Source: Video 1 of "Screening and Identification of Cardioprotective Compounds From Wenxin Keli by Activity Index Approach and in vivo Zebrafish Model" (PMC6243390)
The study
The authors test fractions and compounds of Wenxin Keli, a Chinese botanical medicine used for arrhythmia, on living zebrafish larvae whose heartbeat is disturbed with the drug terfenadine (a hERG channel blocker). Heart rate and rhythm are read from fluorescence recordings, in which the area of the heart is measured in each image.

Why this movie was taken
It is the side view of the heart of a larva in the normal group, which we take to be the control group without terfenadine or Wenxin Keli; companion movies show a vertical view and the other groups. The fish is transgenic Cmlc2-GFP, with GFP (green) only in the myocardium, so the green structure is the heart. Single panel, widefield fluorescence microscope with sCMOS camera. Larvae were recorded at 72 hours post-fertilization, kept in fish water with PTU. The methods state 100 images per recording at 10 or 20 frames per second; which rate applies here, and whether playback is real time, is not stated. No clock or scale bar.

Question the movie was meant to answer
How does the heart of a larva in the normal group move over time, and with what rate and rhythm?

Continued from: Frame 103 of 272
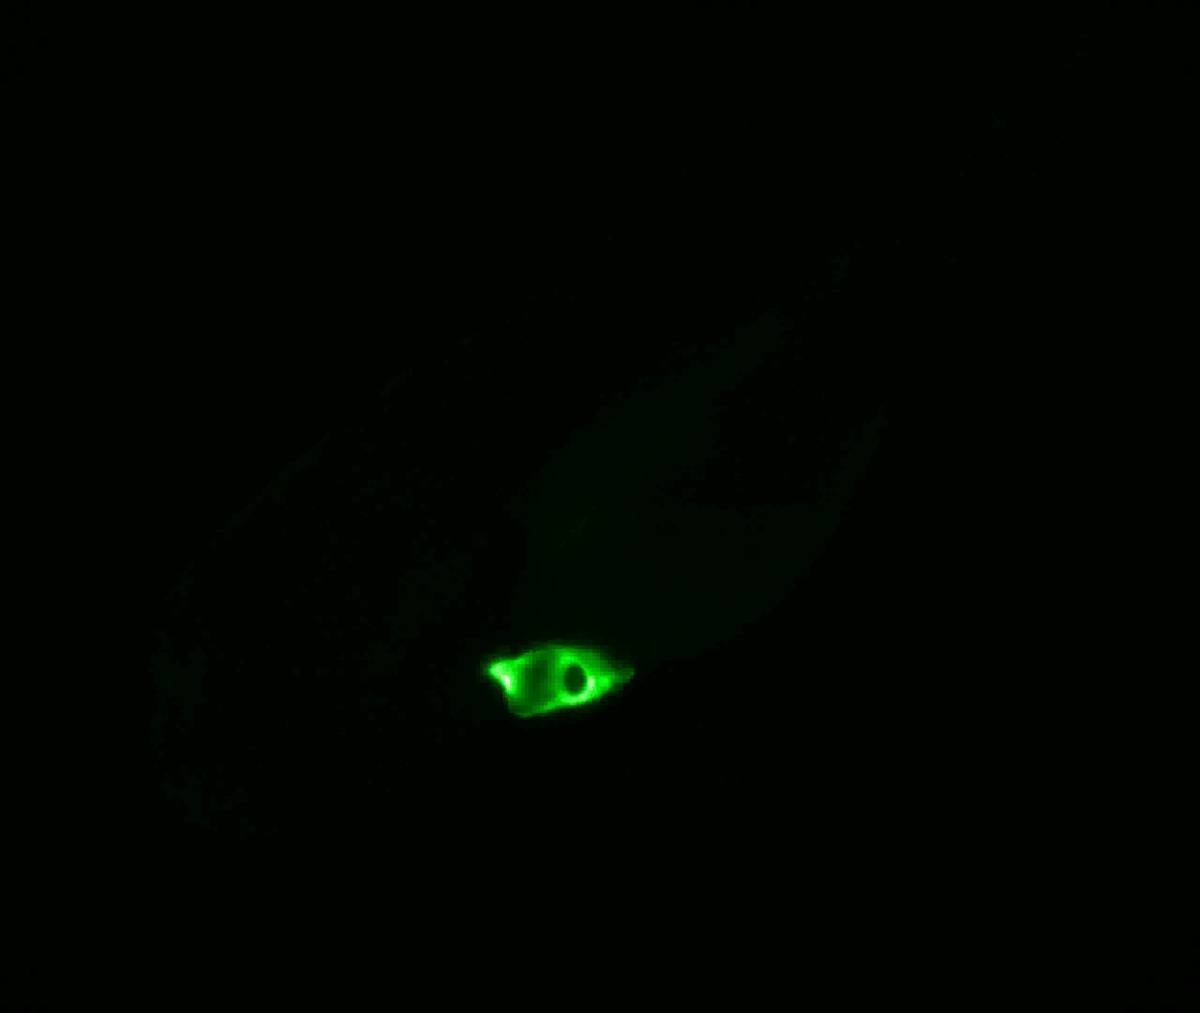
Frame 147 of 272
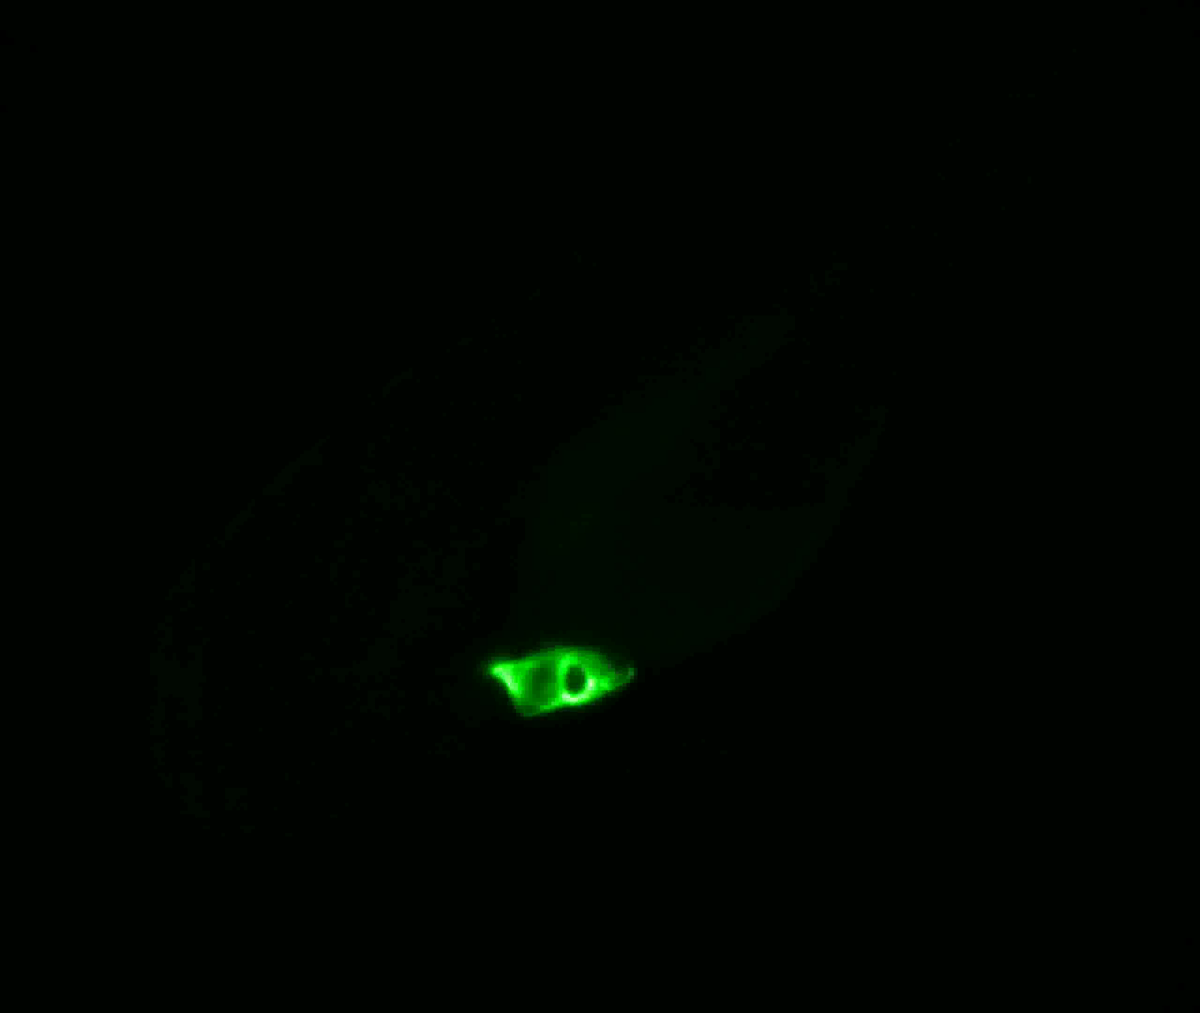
The heart is still pumping at about the same rate and depth. The ventricle is again filled at frame 147, eleven frames after its filled state at 136; 103 to 147 would span four such beats. Its walls close almost completely at 141–143, so contraction shows no visible weakening. The filled states drift slightly: the ringed lumen is smaller at 147 than at 136 or 103. Each beat is just under four images long, so it is caught a little later each time; the drift is too steady to need beat-to-beat variation.

The ring is smallest in early ventricular contraction (139–140), reopens as the ventricle tightens, is widest as it relaxes (144–146), then narrows while the ventricular lumen darkens and broadens. This order suits canal muscle that relaxes for filling and constricts as excitation passes on to the ventricle, although movement through focus could alter the ring's apparent size. The thin venous sheet follows a different course. It is faint and stretched at 141–143 and becomes compact, its muscle beside the ring more than twice as bright, at 144–146, just as the ventricle opens. That is what a contracting atrium pushing blood into the ventricle should look like.

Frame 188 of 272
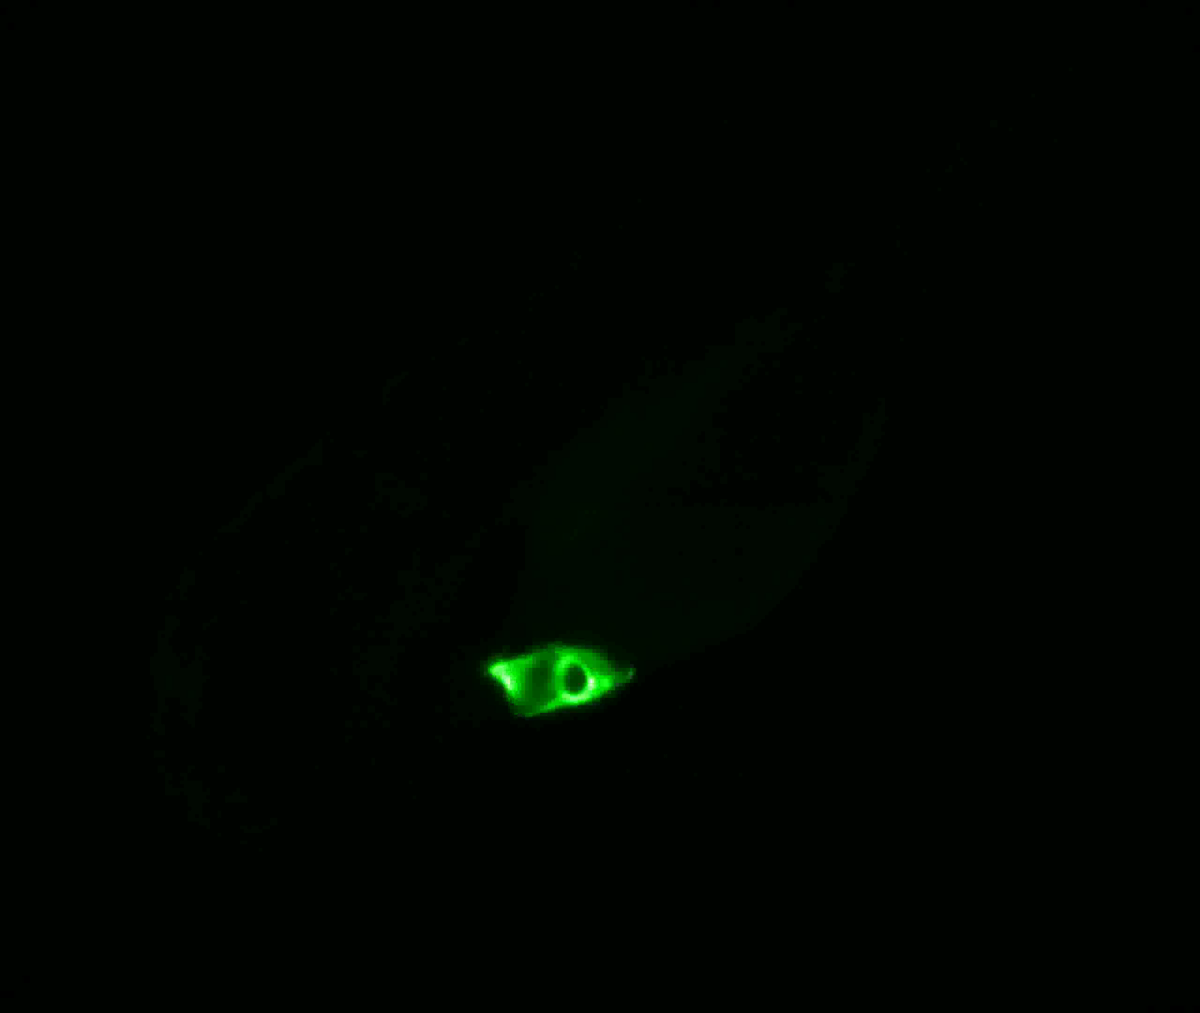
The heart keeps its rhythm, with the ventricle filled again at frame 188, eleven frames after 177, and closing as fully as before. The thin atrial muscle at the venous end is compact at 177–179, stretched and faint at 183–184, and compact again by 188. One atrial compaction per ventricular contraction fits one-to-one conduction. In the 2:1 block described in terfenadine-treated larvae (PMC8533351), the atrium should compact a second time with no ventricular response.

Three beats after 147, at 180, the ventricle is not just filled but already contracting. The phase drift thus continues in one direction, supporting a steady beat just under four images long, slightly above 150 per minute if imaging ran at 10 per second.

The ring narrows at 180–184 as the ventricle contracts, so it does not act like a chamber emptying beforehand. At 185–187 it has reopened but is still pulled toward the arterial pole beside a nearly closed ventricle. Yet the venous muscle is already half again as bright as at 183–184 and its strand slightly shorter. The atrium therefore seems to begin contracting on its own, rather than being pushed together by the refilling ventricle.

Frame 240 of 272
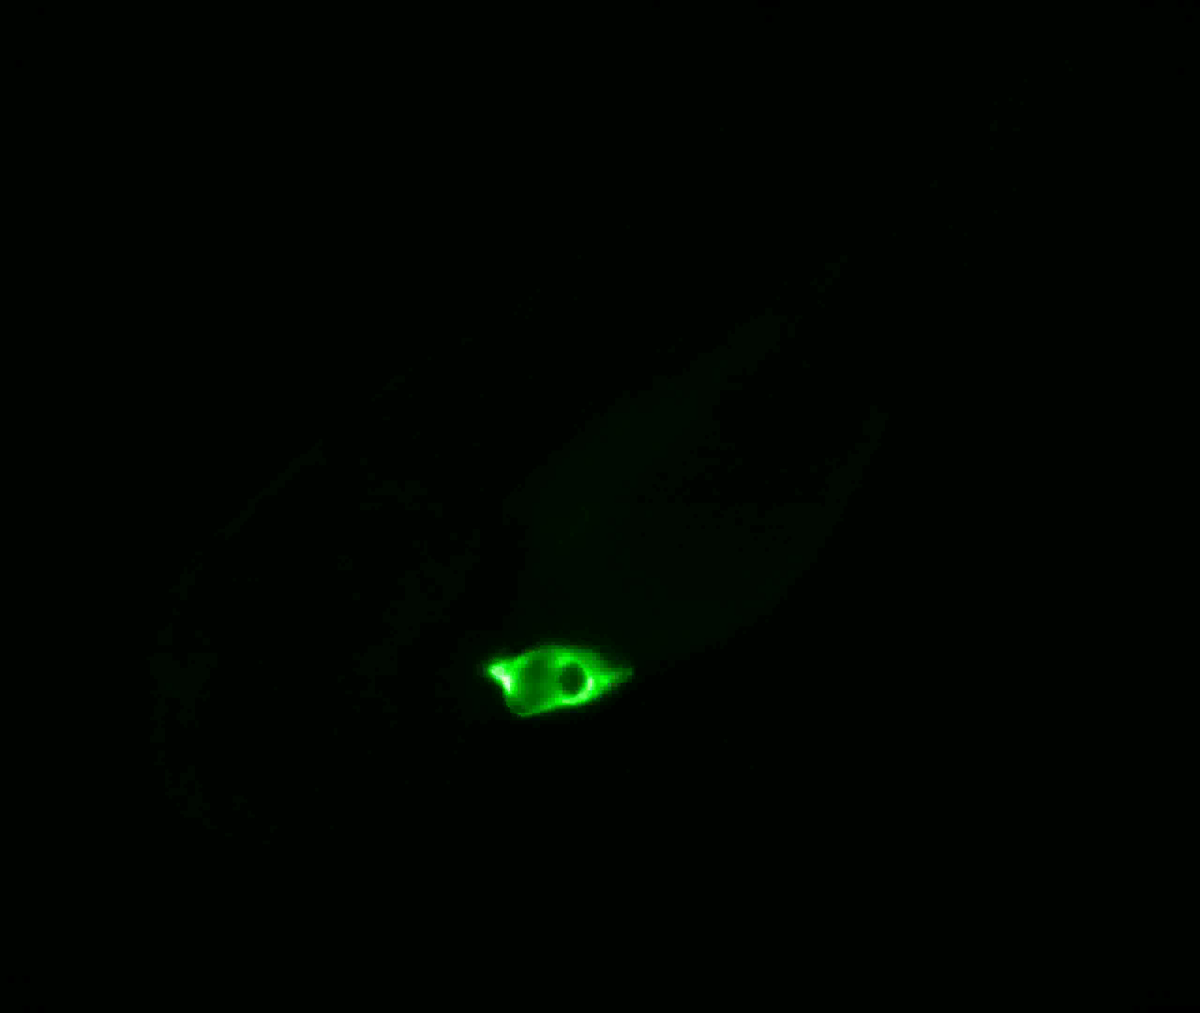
The heart is still in steady rhythm late in the recording, and at frame 240 the ventricle is nearly full while the atrium, the thin venous sheet, is drawn into a compact wedge. At 218–223 the whole heart shifts toward its arterial end by about 3% of its length and soon settles back. This is perhaps a twitch of the larva; the beats on either side keep their timing, so it is not an extra beat.

Over the latest beat, both lumens are broad at 229–230. The ring then narrows to a complete band by 232, with the ventricle just past full, and the ventricle tightens from 235 to 239. The venous sheet is compact at 229–232 and stretched at 235–239. One compaction per ventricular contraction again fits one-to-one conduction, with no sign of weakening.

The state at 240 is slightly later than at 229 but earlier than at 188. About five beats, or 19 images, separate 188 from 240, so the cycle is roughly 3.86 images, about 156 per minute at 10 images per second.

The venous sheet is still stretched at 239 although the ring has begun to widen. Canal and atrium therefore change on different schedules, the ring reopening before the atrium compacts.

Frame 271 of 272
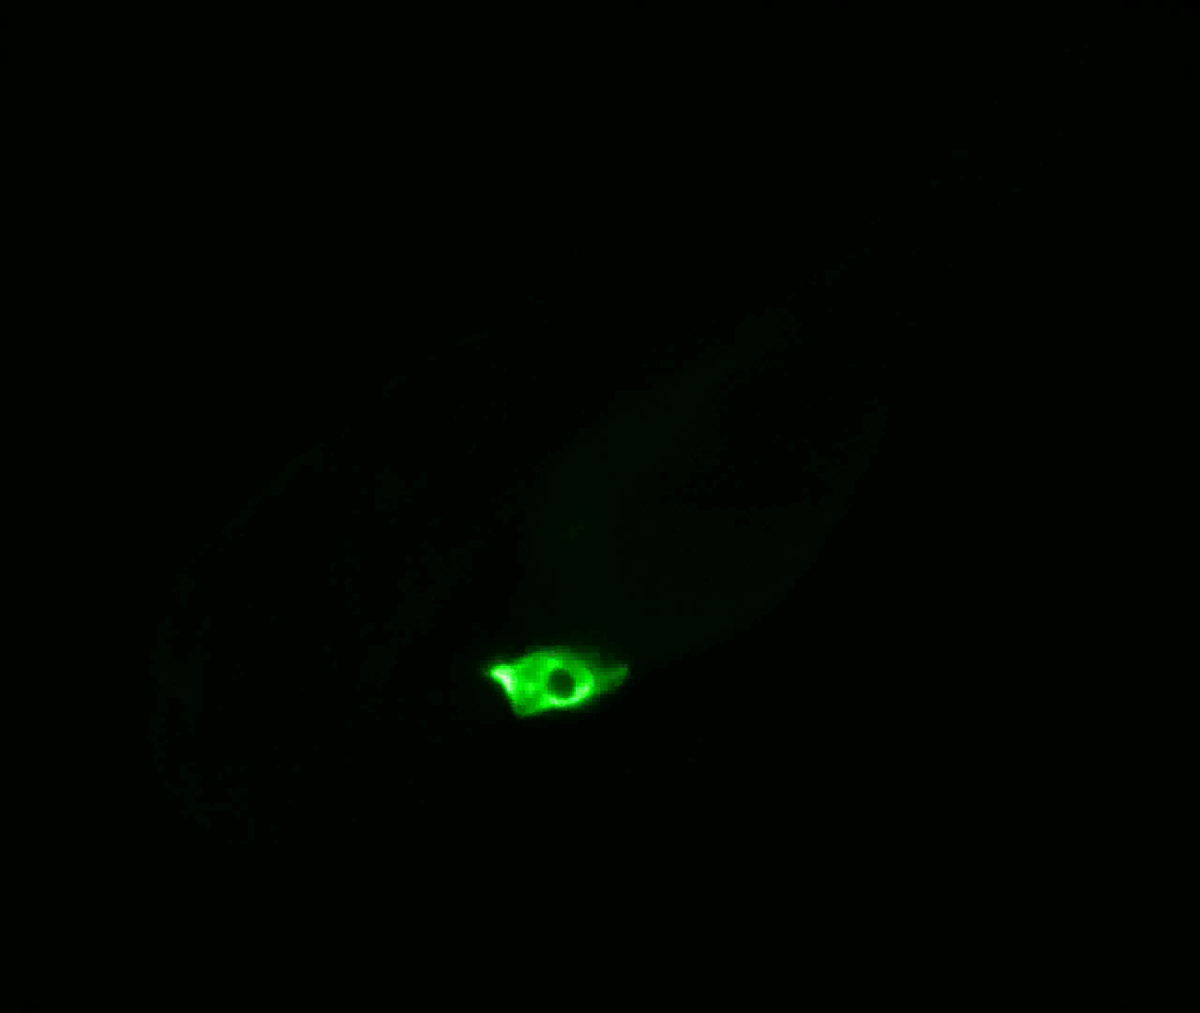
The ventricle is just starting to relax as the recording ends, beside a wide ring and an atrium that has already begun to contract. The preceding cycle runs in the usual order: the tight ventricle at 260–261 opens into a broad, dark lumen by 263, draws in at 265–267, is reduced to a small cleft at 268–270 and loosens at 271. Between 268 and 271 the thin venous muscle becomes half again as bright, although the ventricle has barely opened. Atrial contraction thus seems to lead, so its push and the recoil of the relaxing ventricular wall probably overlap during filling.

The ring narrows less than in some earlier beats, but about as much as in the beat from 177 to 188, which was sampled at similar moments. Its tightest moment fell between images, so this does not indicate a weaker beat.

Frame 271 is slightly later in phase than 260–261, continuing the drift of a cycle of about 3.86 images, or 156 beats per minute if imaged at 10 per second. The whole recording holds about 26 cycles, evenly spaced to within about 2% of a beat, with no pause, dropped beat or ventricular weakening. It gives a steady reference for terfenadine-treated hearts.

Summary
The larval heart pumps through alternating filling and contraction of two chambers. The broad chamber next to the tapered, tethered arterial end is most likely the ventricle, and the dim, thin-walled sheet toward the yolk is probably the atrium. The bright ring between them is probably the atrioventricular canal seen end-on, as I first proposed; companion side views show such a ring beside a separate dim chamber, and cmlc2 is expressed more weakly in the atrium (PMC2773122). Cmlc2-GFP marks muscle only, so blood flow and valves are not visible.

The ventricle is filled near frames 1, 9, 62 and 188. Its walls close to a small cleft at frames 4, 12, 57 and 141–143. The atrial sheet is stretched and faint while the ventricle is tight (141–143, 183–184) and compact and bright as the ventricle opens and fills (144–147, 188). The ring loses more than half its opening in early ventricular contraction, reopens while the ventricle is still tight, and is widest as it relaxes.

The cycle repeats about 26 times with no weakening or dilation. At 218–223 the whole heart shifts briefly by about 3% of its length, without disturbing the beat.

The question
The movie answers rhythm clearly and rate only partly. Successive beats are about 10.5 playback frames apart, with none missing and intervals even to about 2% of a beat. The atrial sheet compacts once per ventricular contraction, suggesting one-to-one conduction.

The 272 frames hold exactly 100 distinct images, so a beat lasts about 3.86 images. That gives about 156 beats per minute at 10 images per second, near the 171 ± 6 reported at this age (PMC13262856), or an implausible 311 at 20. The imaging rate is unconfirmed. Drug effects cannot be judged from this larva alone.

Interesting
First, the ventricle may help fill the atrium. As it empties, the ring is drawn toward the arterial pole by about 9% of the heart's length, and the atrial sheet is stretched toward its anchored strand. Moderately sure; focus changes could contribute. Fast light-sheet imaging with labelled red cells would show whether venous inflow rises then, especially if the atrium is silenced optogenetically.

Second, with all images sorted by phase, atrial muscle brightens and its strand shortens about a tenth of a cycle before the ventricular lumen opens and the ring moves back. Atrial contraction may therefore overlap ventricular recoil, leaving little passive filling. Low to moderate confidence at four images per beat. Chamber volumes and canal flow at over 100 images per second would separate the two.

Third, the ring begins to narrow just before the ventricle contracts and reopens before it relaxes, perhaps because canal muscle contracts between the two chambers; tilt could mimic this. Fairly unsure. A voltage or calcium reporter with labelled valve endocardium could compare canal contraction with valve closure, with and without terfenadine. The apparent differences in narrowing between beats come from sampling at different moments, since beats sampled alike narrow alike.

